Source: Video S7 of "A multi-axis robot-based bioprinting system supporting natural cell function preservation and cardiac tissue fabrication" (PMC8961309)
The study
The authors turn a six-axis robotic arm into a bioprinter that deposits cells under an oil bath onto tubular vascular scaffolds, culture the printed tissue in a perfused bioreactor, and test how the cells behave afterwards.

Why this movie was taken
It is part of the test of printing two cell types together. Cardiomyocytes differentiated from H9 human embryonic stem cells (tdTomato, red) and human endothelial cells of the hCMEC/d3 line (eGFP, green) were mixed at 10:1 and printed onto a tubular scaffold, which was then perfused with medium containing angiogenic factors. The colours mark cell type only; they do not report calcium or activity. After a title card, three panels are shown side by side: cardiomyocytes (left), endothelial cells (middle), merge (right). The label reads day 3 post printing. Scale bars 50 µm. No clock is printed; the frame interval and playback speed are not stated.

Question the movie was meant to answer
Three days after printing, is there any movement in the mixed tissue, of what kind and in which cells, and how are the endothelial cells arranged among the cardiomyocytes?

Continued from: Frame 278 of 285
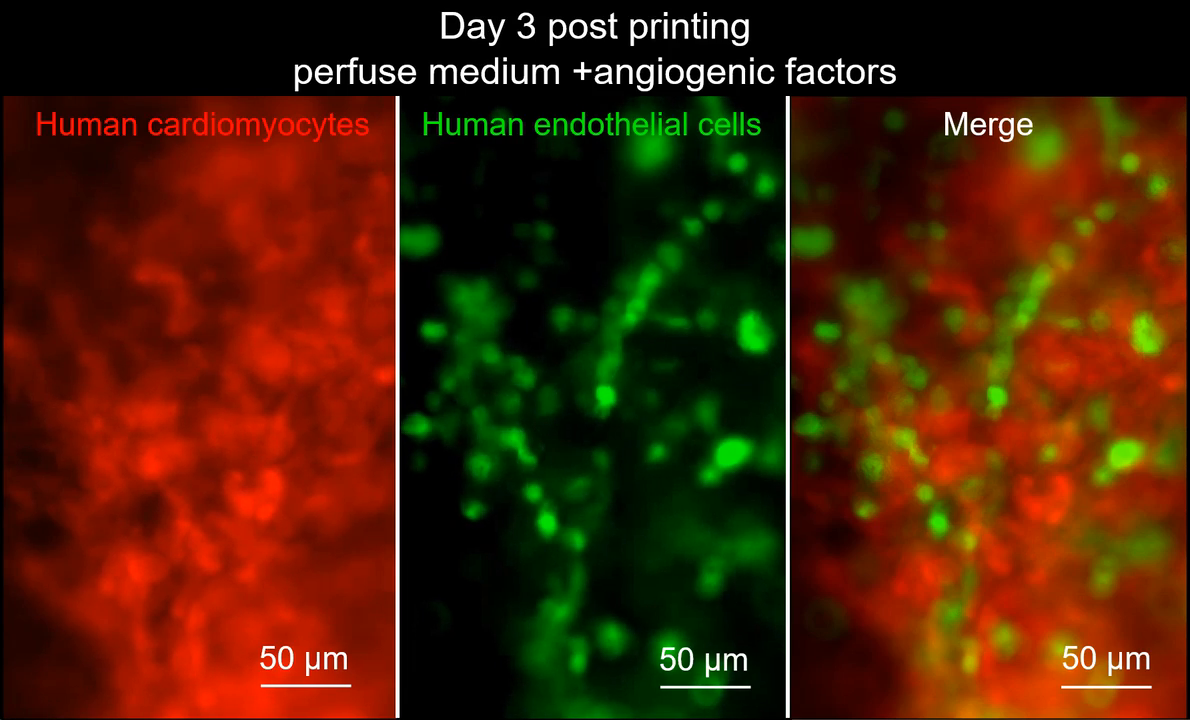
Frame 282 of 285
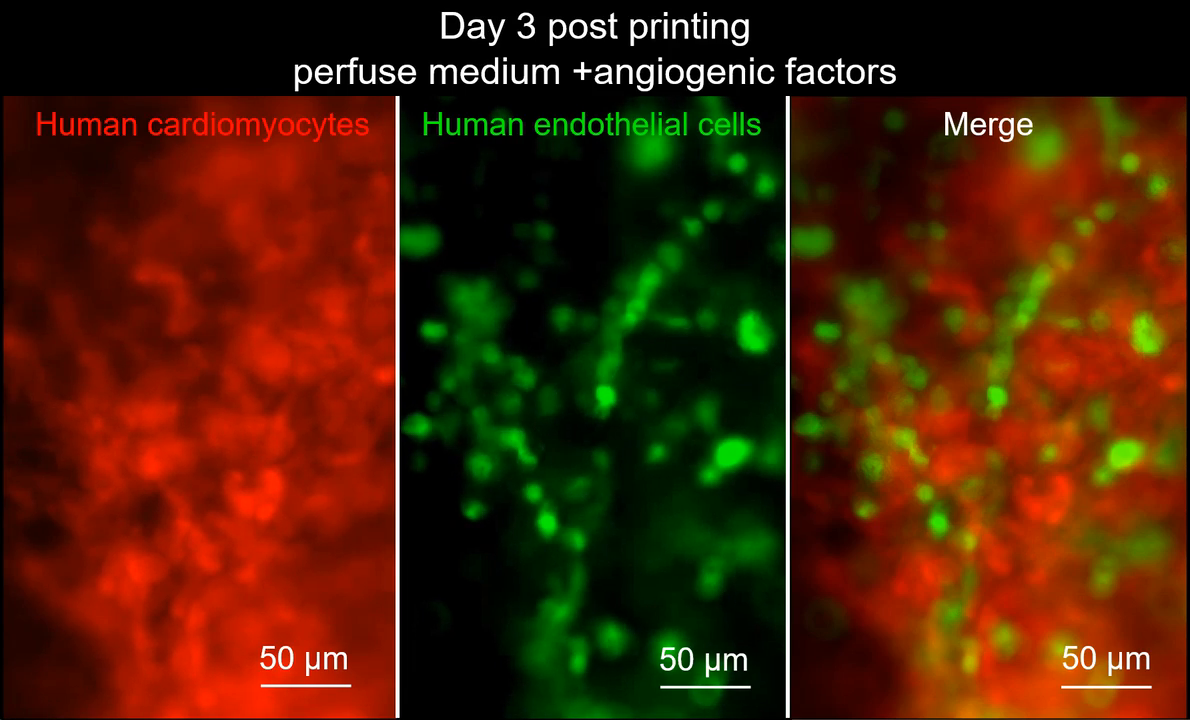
The endothelial network is held at the top of its fifth stroke. The long row and the small chain below it stay about 1.3 µm from their resting positions, moving by no more than about 0.15 µm, as they paused in earlier beats before sliding back. A held position after a fast stroke fits muscle around them that is still contracted.

The tdTomato cardiomyocytes, in their separately timed view, are at rest between beats: the cells around the dark gap and the curved bright cluster keep their spacing and outlines to within 0.1 µm. The quiet in that view is therefore the diastolic pause of a beating tissue.

The endothelial cells keep the same contacts and gaps, still part beaded row and part scattered singles, so their early alignment survives repeated beating.

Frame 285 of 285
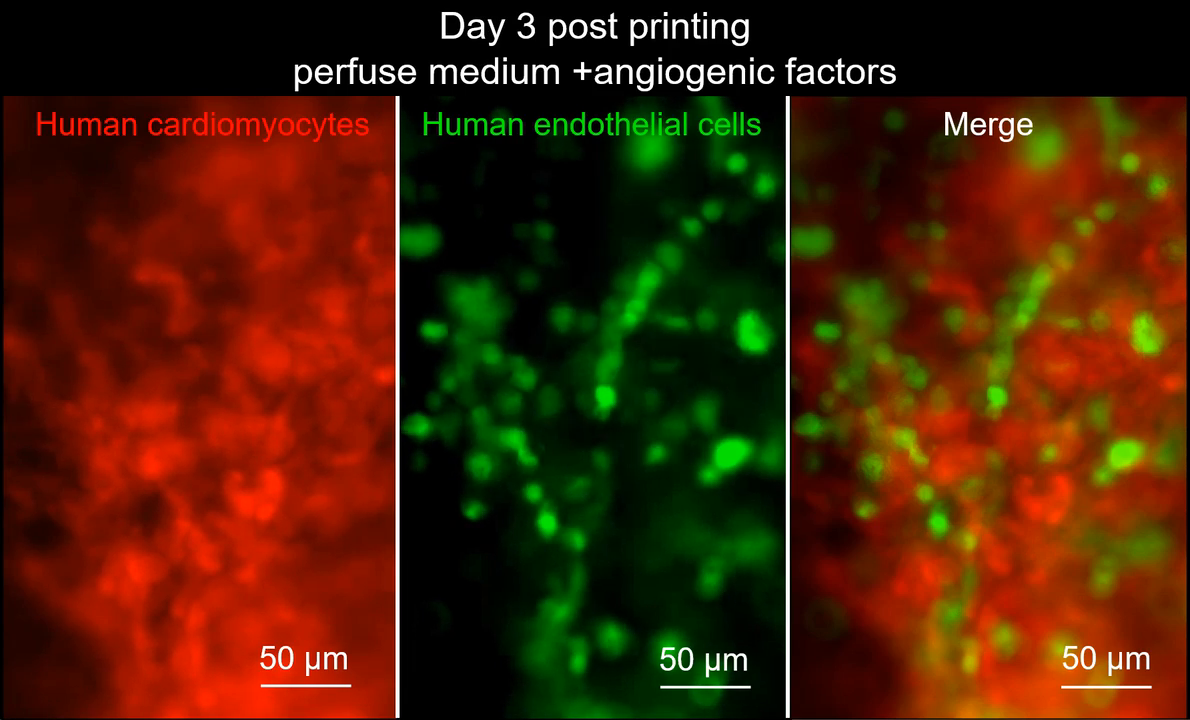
The endothelial cells begin to relax as the recording ends. The far part of the long row and the large bright clusters step back by 0.4–0.5 µm, the cell ending the row by about 0.35 µm, while the small chain below it stays displaced, so the fifth return is cut off. The step coincides with a refresh of the video, so its speed is uncertain. The tdTomato cardiomyocytes stay at rest.

Over the recording, the cardiomyocytes made four strokes with return and the endothelial cells five, the last incomplete, each of about 1 µm and each with a faster stroke than return. The fixed pattern, with large movement in the centre, little at the dim margin and local shortening beside stretching, is best explained by collective contraction of the cardiomyocytes, with endothelial cells carried along. A pulsatile flow is a weaker alternative that the movie alone cannot rule out.

The endothelial cells are partly aligned in beaded rows and partly scattered through a dense cardiomyocyte mass. That arrangement suggests early cord assembly, with no visible lumen to show a working vessel.

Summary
The printed tissue is a dense mass of young tdTomato cardiomyocytes with fewer eGFP endothelial cells among them, and it beats. Such cardiomyocytes usually beat spontaneously: calcium rises, myosin pulls on actin, and adhesions pass the force to neighbours. Endothelial cells have no sarcomeres, so their rhythmic movement is probably passive.

The title card lasts through frame 48 and the tissue is in view from frame 49. The cardiomyocytes make four strokes, starting at about frames 54, 110–117, 168–173 and 226, each carrying cells near the dark gap 1–1.5 µm toward the curved bright cluster, followed by a slower return. The endothelial cells make five, starting at about 66–70, 113–117, 163, 210–212 and 271–274; the row and the chain below it move 1.1–1.4 µm toward the large bright clusters and come back to within about 0.2 µm each time, except that the fifth return is cut off at frame 285. The clusters move too, by about 1 µm in another direction. Endothelial cells keep their neighbours throughout, so I saw no migration or new joining.

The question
There is movement: a small, repeated beat across most of the field in both cell types (54–285). It is largest in the centre and almost absent at the dim margin. During each stroke some neighbouring cells draw together, with local strain of about 1–2%, while cells on the other side are pulled apart. The stroke takes a few frames and the return usually 12–25, the asymmetry also measured in isolated stem-cell cardiomyocytes (PMC3984432). Together these favour contraction of the cardiomyocytes, with endothelial cells carried along, over drift or a pulse of flow; flow pulses are not formally excluded. The authors also describe the recording as collective contraction. The beat is collective in that most cells in each view move within a few frames of one another. Timing between cell types cannot be judged: strokes come about every 60 frames in the cardiomyocyte view but mostly every 46–49 in the endothelial view, so these are probably separate recordings or playback speeds, and the merge is a still image. No true beat rate can be given.

Endothelial cells form partial, beaded rows, one about 150 µm long, plus scattered singles and clusters (49–285). No lumen is visible.

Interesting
1. The far end of the endothelial row and the bright clusters often start a few frames before the row's near end (66 against 70, 113 against 117). Excitation may start on that side, or slack may be taken up there first. I am fairly sure of the beat and unsure of this order, because video compression releases motion in jumps. Fast simultaneous two-channel imaging with a calcium indicator, with perfusion paused and then with blebbistatin to block myosin, would separate these and test flow.

2. The endothelial rows are made of mostly rounded, poorly spread cells. They could be early cords, or cells lined up by printing. The beading is clear; its origin is a guess. Imaging from day 0, with and without angiogenic factors, plus VE-cadherin and viability staining, would test this.

3. Below the central chain, an eGFP strand overlaps a tdTomato streak in the merge. The two cell types may share a guiding path, but different depths or signal bleed-through could produce the overlap, so my confidence is low. Confocal sections with single-label controls would show whether they touch, and connexin 43 and cadherin staining what joins them.

